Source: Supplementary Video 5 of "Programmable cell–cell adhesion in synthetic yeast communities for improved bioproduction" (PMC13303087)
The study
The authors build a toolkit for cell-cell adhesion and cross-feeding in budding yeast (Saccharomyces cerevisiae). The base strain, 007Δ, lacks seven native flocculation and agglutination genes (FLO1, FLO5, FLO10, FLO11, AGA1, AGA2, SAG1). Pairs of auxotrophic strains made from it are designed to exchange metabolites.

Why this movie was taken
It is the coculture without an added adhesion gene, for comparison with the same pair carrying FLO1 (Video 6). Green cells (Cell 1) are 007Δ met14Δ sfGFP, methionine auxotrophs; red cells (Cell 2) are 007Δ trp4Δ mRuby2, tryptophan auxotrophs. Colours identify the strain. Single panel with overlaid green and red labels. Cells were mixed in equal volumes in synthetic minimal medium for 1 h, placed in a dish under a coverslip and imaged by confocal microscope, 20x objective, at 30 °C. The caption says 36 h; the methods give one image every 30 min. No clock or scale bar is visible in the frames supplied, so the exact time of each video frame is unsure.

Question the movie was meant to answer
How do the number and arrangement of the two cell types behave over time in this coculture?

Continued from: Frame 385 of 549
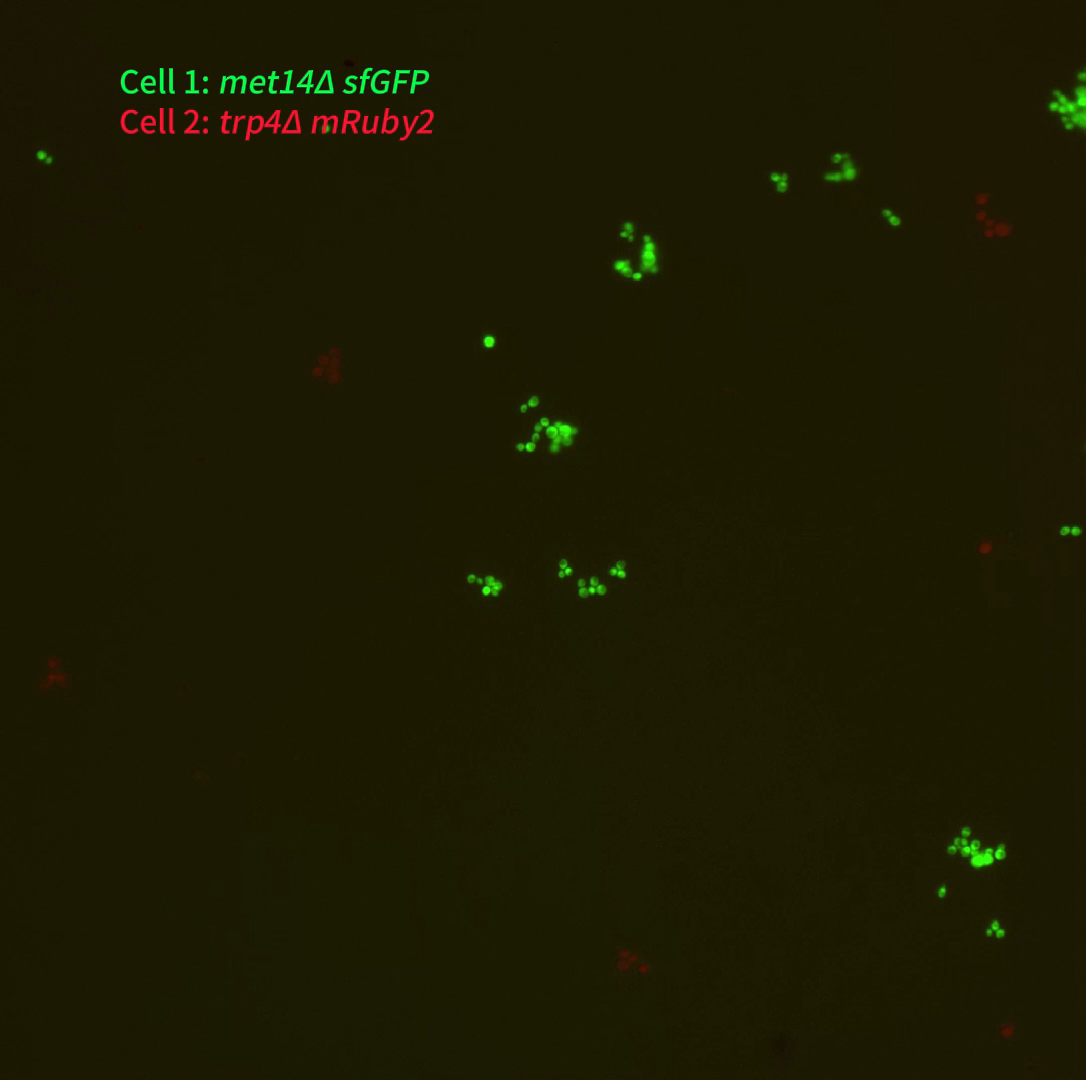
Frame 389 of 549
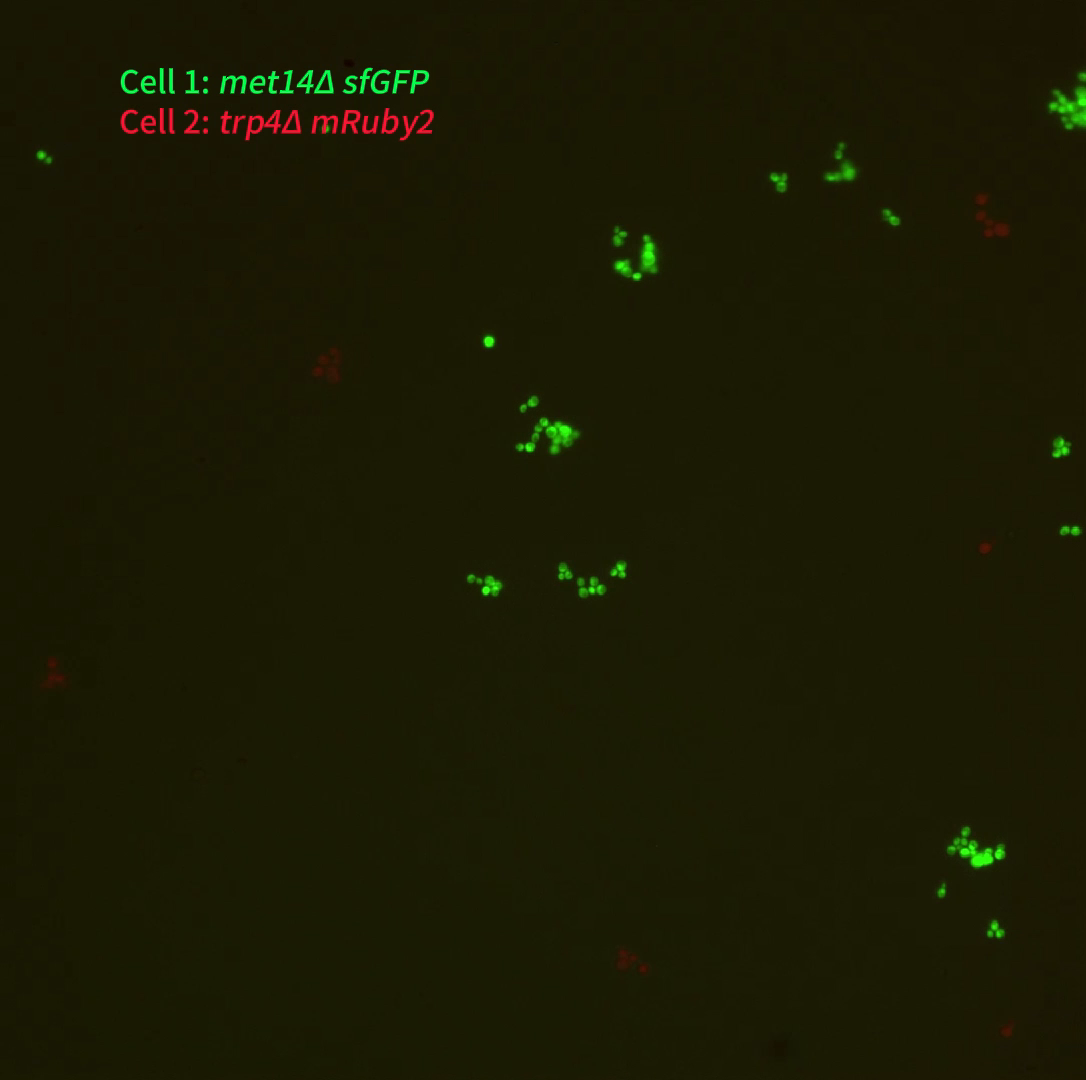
Both long-undivided trp4Δ singles are now budding. One shows its first small bud in this step, and the lobe that appeared on the other half an hour ago has enlarged. They lie about 40 cell diameters apart, so near-simultaneous budding after roughly 26 h would fit a shared supply crossing a threshold, although two cells can coincide by chance.

In the same step a whole met14Δ family of about four or five cells is carried into view and comes to rest, so this strain spreads as intact small groups as well as loose daughters. So many cells could not arise in about half an hour where the field was empty. The family lies only a few cell diameters inside the field's margin, close enough for thermal wandering from just outside, though weak flow or settling from above is possible. It rests about ten cell diameters from one of the budding trp4Δ cells. It is unlikely to have caused that bud, which must have begun at about the time of its arrival or before, and no mixed contact forms.

Elsewhere, the trio beside a large met14Δ group shifts about one cell diameter and turns. A short chain in another group swings outward while its base stays put, as expected if it is tethered at one end. One small met14Δ cell shows a clearer lobe, probably a bud.

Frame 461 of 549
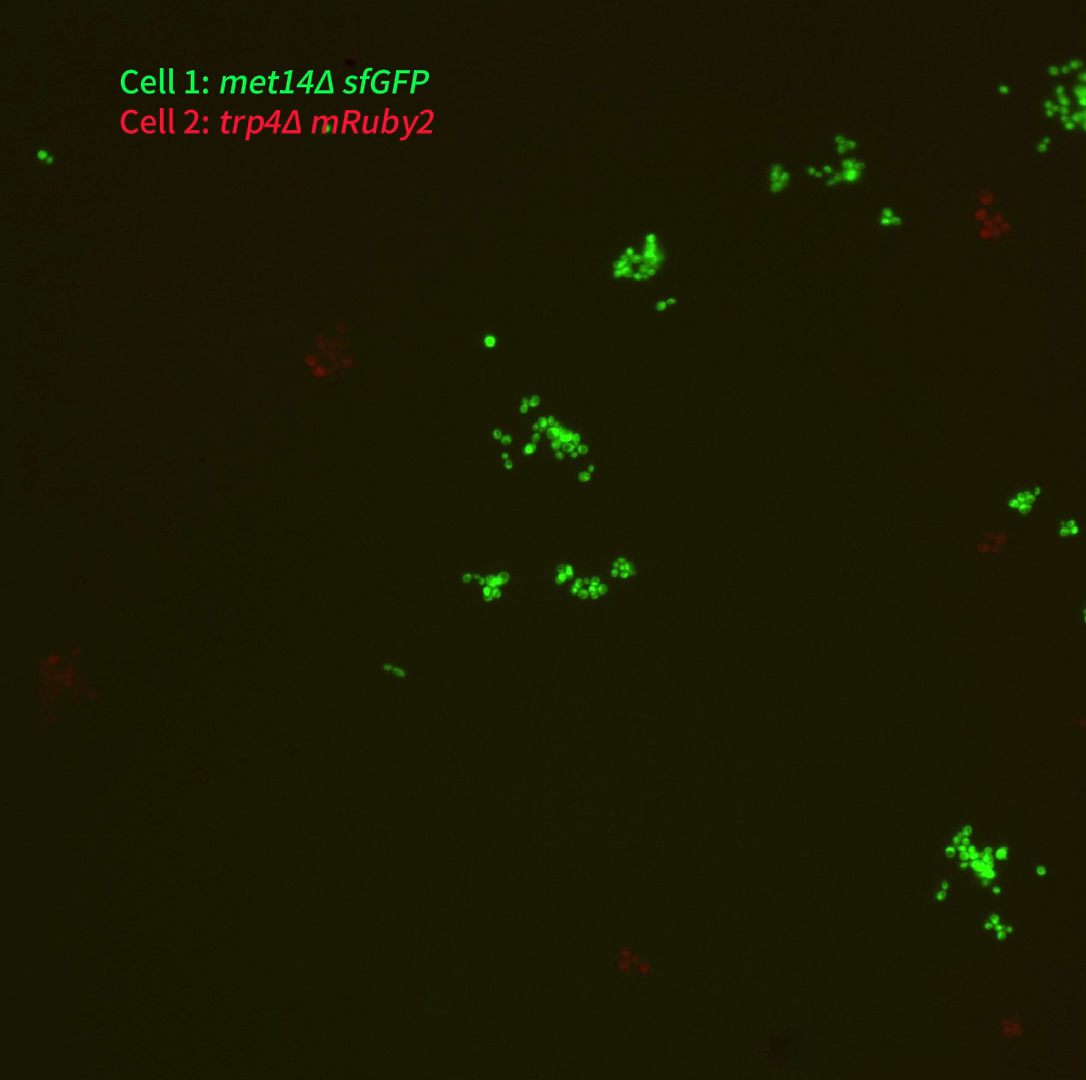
The trp4Δ strain is catching up. Its two late-budding singles each reach about three or four cells over roughly 4.7 h, so they had been lagging, not dead or permanently arrested. mRuby2 falls by about a third in one of these families but hardly at all in the other, so dilution by growth shows clearly in only one. Three of the four older trp4Δ families also gain cells, two of them strongly, while one barely changes. Growth that takes off after a day or so of waiting suggests the shared tryptophan supply is rising as met14Δ producers multiply; in other work, tryptophan released into used medium can support a tryptophan auxotroph (PMC7619428). Variable recovery from starvation could contribute.

The met14Δ strain keeps growing and shedding cells. A budded cell appears beside one group, wanders about ten cell diameters over successive images, then stops; a wandering trio merges into a neighbouring met14Δ cluster. The transported met14Δ family drifts to within about three cell diameters of a newly growing trp4Δ family, the closest approach yet, without contact. The bright met14Δ single still does not divide.

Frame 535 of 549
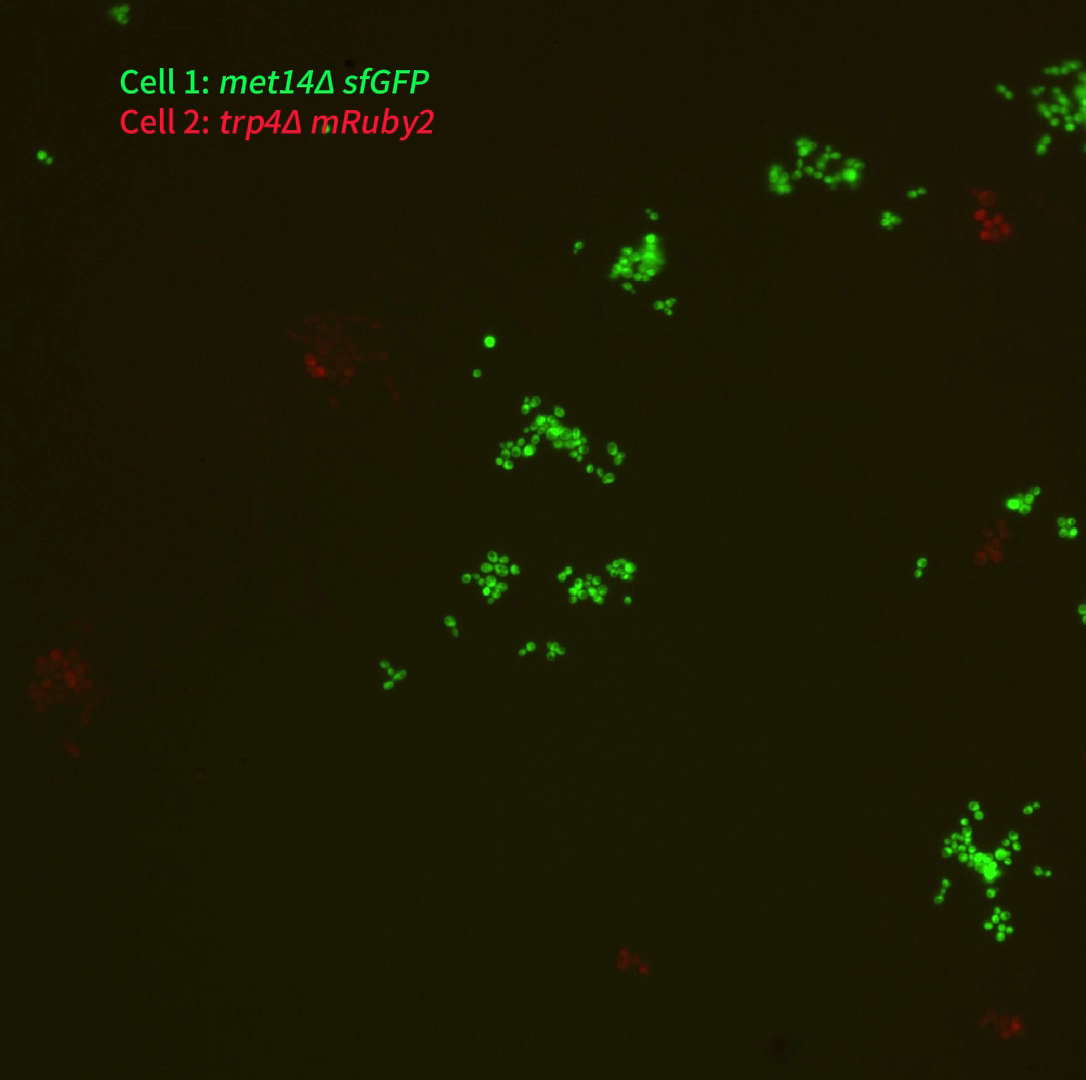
Both strains keep growing, and nothing holds partners together when they come close. Over nearly 5 h, if time runs evenly, visible trp4Δ cells nearly double and met14Δ cells rise by about half, though stacking hides some. A budded met14Δ cell or pair arrives near the trp4Δ family at the right of the field, shifts about over successive images and stays several cell diameters away, without being caught. Growth of this trp4Δ family, from about four to seven or eight cells, narrows its gap to a met14Δ family on its other side to about one cell diameter, still without clear contact.

Trp4Δ cells now come loose too. Single cells leave the two largest families, move a few cell diameters and go on to form pairs. In one of these families two bright cells stay undivided while dim neighbours multiply around them, so siblings differ in growth. These two largest families are not close to met14Δ clusters, yet another trp4Δ family, also far off, stays near four cells. Distance to a partner therefore does not predict growth here, which favours a shared dilute pool plus differences between families. Shed met14Δ cells settle and bud. The bright met14Δ single remains undivided; a small cell that appears about three diameters from it could be a drifter or, less likely, its unseen daughter.

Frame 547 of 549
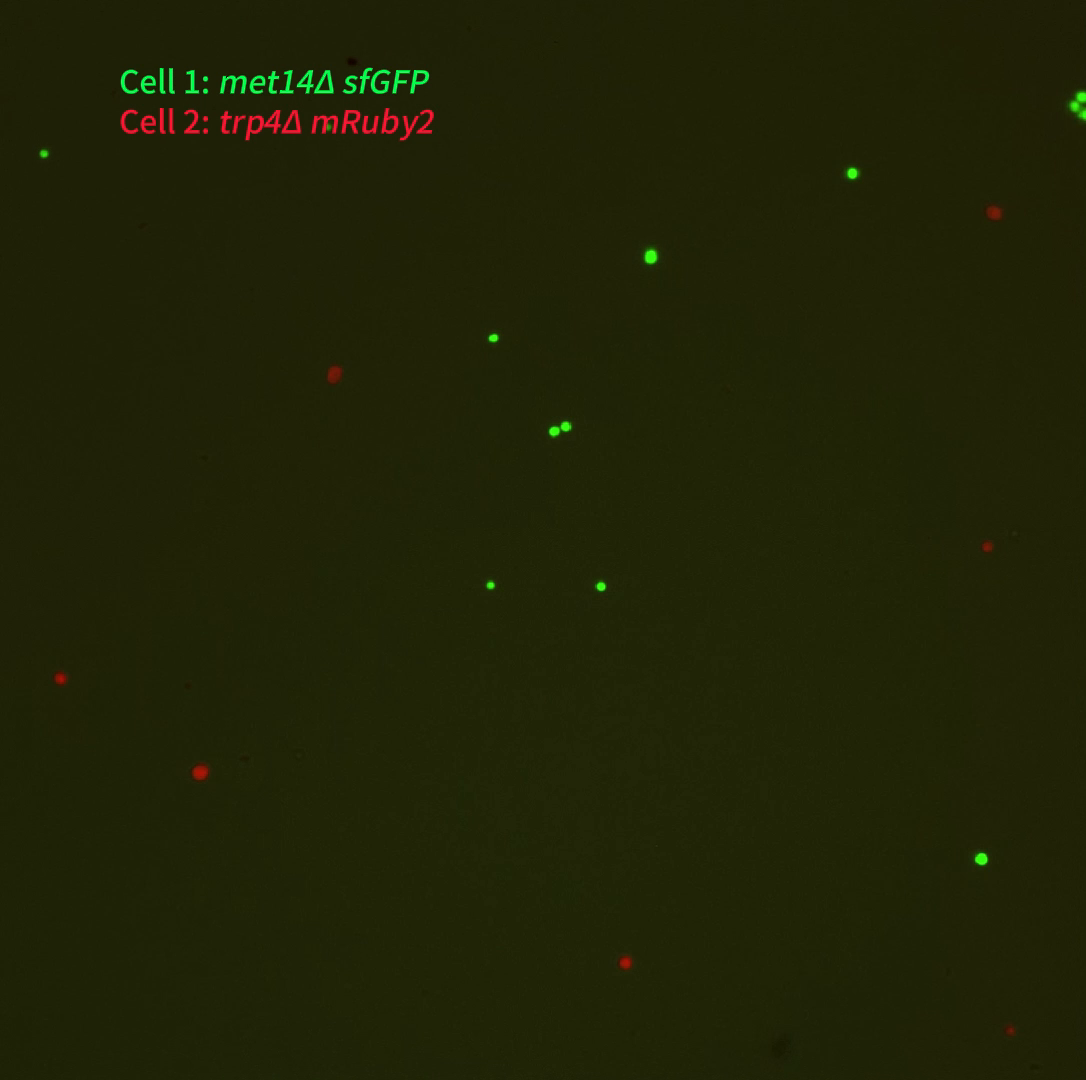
The coculture has not collapsed: the video has started again, because the founder cells, including the trp4Δ cell that died, are back in their original places. These frames add no new time, and the earlier time estimates change only slightly.

Seeing founders and outcome together does show how the community grew. Nearly every met14Δ founder lies where a met14Δ family later stood; the bright single stayed undivided, and the founder nearest the far margin left only about two cells nearby. Six of seven trp4Δ founders produced families. Roughly a dozen met14Δ cells became about 200 that can be told apart, some carried in from outside, while seven trp4Δ cells became perhaps 70 to 90. That is only about four doublings for met14Δ and three and a half for trp4Δ in some 36 h, very slow for yeast. Dilute exchange through the liquid probably limits both strains. Without flocculins, founder positions and drifting daughters set the pattern: separate single-strain families with no clear mixed contacts.

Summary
Each strain lacks an amino acid that its partner can make, and without flocculins the cells must trade through the liquid between them. Times assume even playback over about 36 h. The culture began as scattered founders, roughly a dozen met14Δ and seven trp4Δ. The met14Δ cells first budded at about 3–4 h, perhaps using stored sulfur, and then some stalled. One trp4Δ cell abruptly lost its mRuby2 signal at about 6 h and probably died. Four other trp4Δ cells first budded at about 12–16 h. By about 22 h both strains were growing in many places, and the last two trp4Δ singles budded within about half an hour of each other, near 26 h, and founded families. Continued growth across wide gaps fits exchange through a dilute, probably rising, metabolite pool, though the movie measures no metabolites. Most daughters stayed near their mothers, but met14Δ cells and small groups, and late on some trp4Δ cells, came loose, wandered and settled elsewhere. By about 35 h there were about 200 met14Δ and perhaps 70–90 trp4Δ cells. The closing frames replay the start.

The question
Both strains increase slowly, by about four doublings for met14Δ and three and a half for trp4Δ, and they remain separate single-strain families. Frame 1 shows the founders, frame 155 met14Δ growing alone, frame 259 early trp4Δ budding, frame 389 the last trp4Δ singles budding, and frames 461 and 535 the spreading families. Some families come within about one cell diameter of the other strain, but I saw no clear mixed contact. The movie answers the arrangement question clearly for this field. It answers the number question partly, because cells stack, leave and enter the view, and the clock is inferred. Prototrophic 007Δ cells without FLO1 (Video 7) go from a few founders to a nearly filled field, with the strains side by side, in 24 h. So growth here is slow, and the lack of contact partly reflects sparse cells rather than missing adhesion alone. The FLO1 pair (Video 6) starts with roughly ten times as many met14Δ cells, several times more trp4Δ cells and some mixed clumps, so it is not a matched comparison. Proving cross-feeding would need single-strain controls.

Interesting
First, trp4Δ cells wait many hours longer than met14Δ cells to divide. This is not simply because tryptophan leaks less: in other work yeast releases tryptophan but hardly any methionine (PMC7619428). Met14Δ may hold larger reserves or use sulfide, since met14Δ cells can grow on hydrogen sulfide gas from another strain (PMC10729969), while trp4Δ may wait until enough producers have grown. I am confident of the lag here, not its cause. Growing each strain alone, trapping sulfide, and adding tryptophan or methionine to the pair would test this.

Second, neighbours differ sharply. One met14Δ single stays bright, enlarges slowly and never visibly divides while nearby families grow, yet two trp4Δ singles resume after about a day. This suggests arrest or variable recovery from starvation. The observation is firm but rests on few cells, and the single's apparent size is partly inflated by a saturated signal. Viability dye, a cell-cycle reporter and late amino acid addition would help.

Third, shedding and wandering are seen early in met14Δ but only in the last hours in trp4Δ, from its two largest families. Slower growth probably gives trp4Δ fewer chances, because prototrophic mRuby2 cells in Video 7 scatter readily. Septum separation or glass sticking may still differ. My confidence is moderate. Tracking equal-sized families in supplemented medium, with inert beads to reveal flow, would distinguish these.

